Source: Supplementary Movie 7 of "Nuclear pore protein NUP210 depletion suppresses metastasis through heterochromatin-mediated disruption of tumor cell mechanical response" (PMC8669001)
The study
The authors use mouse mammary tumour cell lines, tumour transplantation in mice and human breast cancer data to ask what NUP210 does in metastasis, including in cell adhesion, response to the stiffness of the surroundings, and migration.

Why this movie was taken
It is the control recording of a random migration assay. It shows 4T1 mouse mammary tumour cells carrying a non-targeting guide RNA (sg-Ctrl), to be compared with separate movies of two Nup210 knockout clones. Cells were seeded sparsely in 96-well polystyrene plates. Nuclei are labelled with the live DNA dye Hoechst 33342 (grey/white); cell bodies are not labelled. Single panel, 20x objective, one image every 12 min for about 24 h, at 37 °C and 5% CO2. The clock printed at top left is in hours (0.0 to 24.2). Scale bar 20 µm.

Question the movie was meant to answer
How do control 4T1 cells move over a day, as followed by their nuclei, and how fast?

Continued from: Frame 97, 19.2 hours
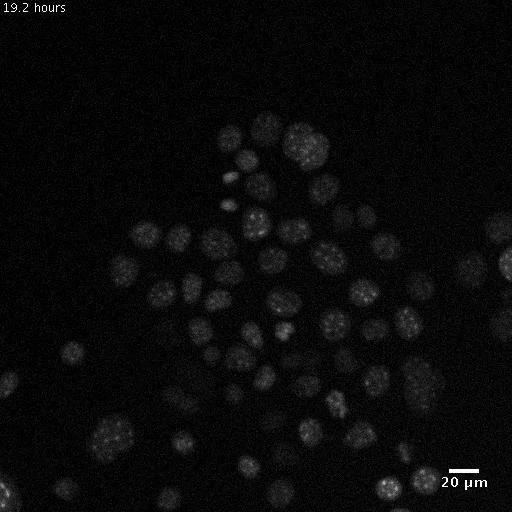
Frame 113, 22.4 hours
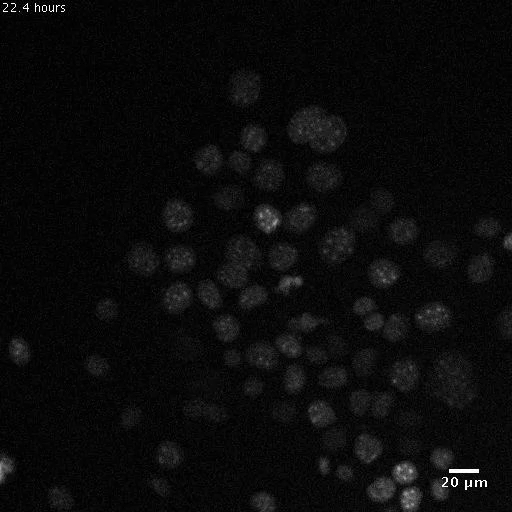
The population keeps dividing, but two neighbouring island cells do not complete mitosis normally. Of the two clumpy masses at 19.2 hours, the lower forms a plate by 19.4 and separates its sisters by 20.2. The central one stays condensed until about 20.6 without a clear plate, then trails dim chromatin and fades without resolving into two daughters, suggesting slippage, chromosome bridging or death. Just above it, another nucleus condenses by 20.6, looks ring-like at 21.4 and is still lobed at 22.4. Each stays condensed about 1.5 hours or more, against roughly half an hour in other cells here. The spindle checkpoint may be holding them; Hoechst and light could contribute.

Other cells divide promptly: an island cell goes from plate at 20.6 to two small nuclei by 21.4, barely displaced beforehand. At the lower margin, a nucleus travels about 37 µm inward well before its plate at 21.8, so crawling, not just recoil, can precede division.

The far-left nuclear pair, now one very large nucleus with about 2.5 times the typical DNA signal, abruptly condenses at 22.2 hours and slides to the edge of view. It is probably a polyploid cell entering mitosis.

The isolated left cell's daughters spread from about 15 to 37 µm apart, while the top cell crawls about 31 µm outward.

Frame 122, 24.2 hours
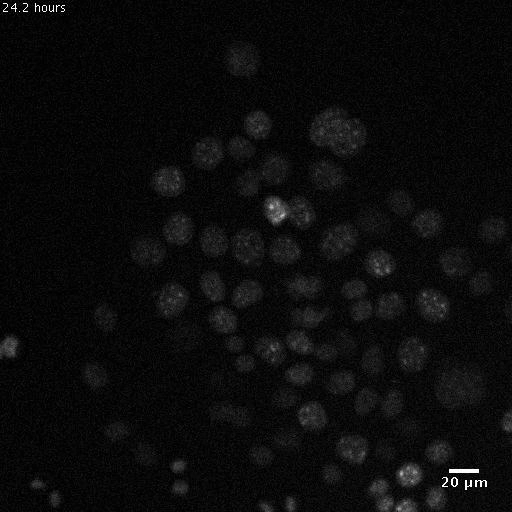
The cells are still dividing at the last frame, and the abnormal mitosis ends without two clear daughters. Its bright lobed chromosomes dim and spread by 22.8–23.2 hours, then form a diffuse body about 23 µm long. That fits slippage or division with unseparated chromatin; the daughters could also overlap. Its neighbour below also persists without fragmenting, so death now looks less likely for both. One interphase nucleus in the upper island does look unwell: it shrinks about 10% and brightens about 30% while other nuclei stay constant, perhaps early apoptotic condensation or compression.

Elsewhere five peripheral cells divide promptly. A right-edge plate at 22.8 hours is two sister sets about 20 µm apart by 23.0, and a lower-right cell keeps the same timing. Three lower cells have separated by 24.0, one only about 9 µm from its interphase position, so recoil is not obligatory.

Upper-left island cells slide outward together by about 20–25 µm while those just below barely move, so this is real migration, about 11–14 µm/h net. The top cell advances about 19 µm. Overall, control cells migrate intermittently, with mitotic displacement adding to nuclear tracks.

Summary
These 4T1 cells behave as a loose, proliferating epithelial island whose cells grip, crawl and rearrange without fully scattering. Presumably protrusion, adhesion and myosin contraction move each cell and its attached nucleus, while weak contacts restrain neighbours; none of this machinery is labelled. From 0.2 to 1.0 hours, peripheral cells crawled in bursts and reversed direction while most island cells moved little. Two plates at 1.0 hours separated their chromosomes by 1.2, and their nuclei were decondensing by 1.8. The island loosened between 3.4 and 4.6 hours, drew partly together by 9.6, then expanded. Divisions recurred to the end, so the field held roughly 35 nuclei at first and about 80 at 24.2 hours. Many edge cells were drawn inward as they condensed and moved outward again afterwards, as expected if rounded cells keep some attachments and later respread. Most mitoses finished within about half an hour, but from about 19 hours two neighbouring cells stayed condensed for 1.5 hours or more and did not resolve into clear daughters. Hoechst dimmed generally, probably through bleaching and dilution at division.

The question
Largely answered for this field. Control cells migrate intermittently, with runs, pauses and turns and no single shared direction. Single-interval bursts reached about 65–75 µm/h (0.4–0.6 hours) and runs about 30–45 µm/h (1.8–2.8 hours). Across all tracked nuclei, with shared drift removed, the median net rate was about 10 µm/h over 12 min, 6.5 over 1 hour and 4 over 4 hours, the fall expected when cells pause and turn. One-hour net travel also declined, from about 8 µm in the first 8 hours to about 5 in the last 8, as the field filled; crowding or light damage could each slow cells. These figures include mitotic displacement and some identity swaps, and come from one field. The same tracking gave about 4.7 and 4.3 µm/h over 1 hour in the two knockout movies. That hints at slower movement, but one field each, holding fewer cells, cannot show what NUP210 contributes.

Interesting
First, mitosis often displaces edge nuclei inward by about 15–46 µm (clearest at 8.8–9.6 and 13.8–14.4 hours). Retained attachments may reel in rounding cells and guide respreading, as retraction fibres guide respreading in mammary epithelial MCF10A cells (PMC7614879). I am confident of the displacement, but only moderately of the cause, since prior crawling and variable recoil occur. Membrane and adhesion labels, with softer substrates, would test it.

Second, some nuclei stay paired or lobed. The third division showed an arm of chromatin between its sisters at 2.4 hours, and its two nuclei then travelled together for hours; the upper abutting pair looks larger at 24.2 hours. They may be binucleate, polyploid cells that remain motile. Such cells need not stop dividing, since the far-left pair became one very large nucleus that condensed, probably for mitosis, at 22.2 hours, though its outcome left the view. Confidence is moderate, because membranes are unlabelled; membrane and FUCCI reporters would help.

Third, the intensely condensed body at 0.0 hours, with about twice the typical DNA signal, became a lobed nucleus by 1.4 and was still crawling at 3.4. With the late failed divisions, this suggests mitotic slippage or missegregation. Confidence is low to moderate, since strong illumination prolongs mitosis in other cells (PMC10620154) and Hoechst itself can slow proliferation (PMC11468280). H2B and tubulin imaging at lower light doses would distinguish these.

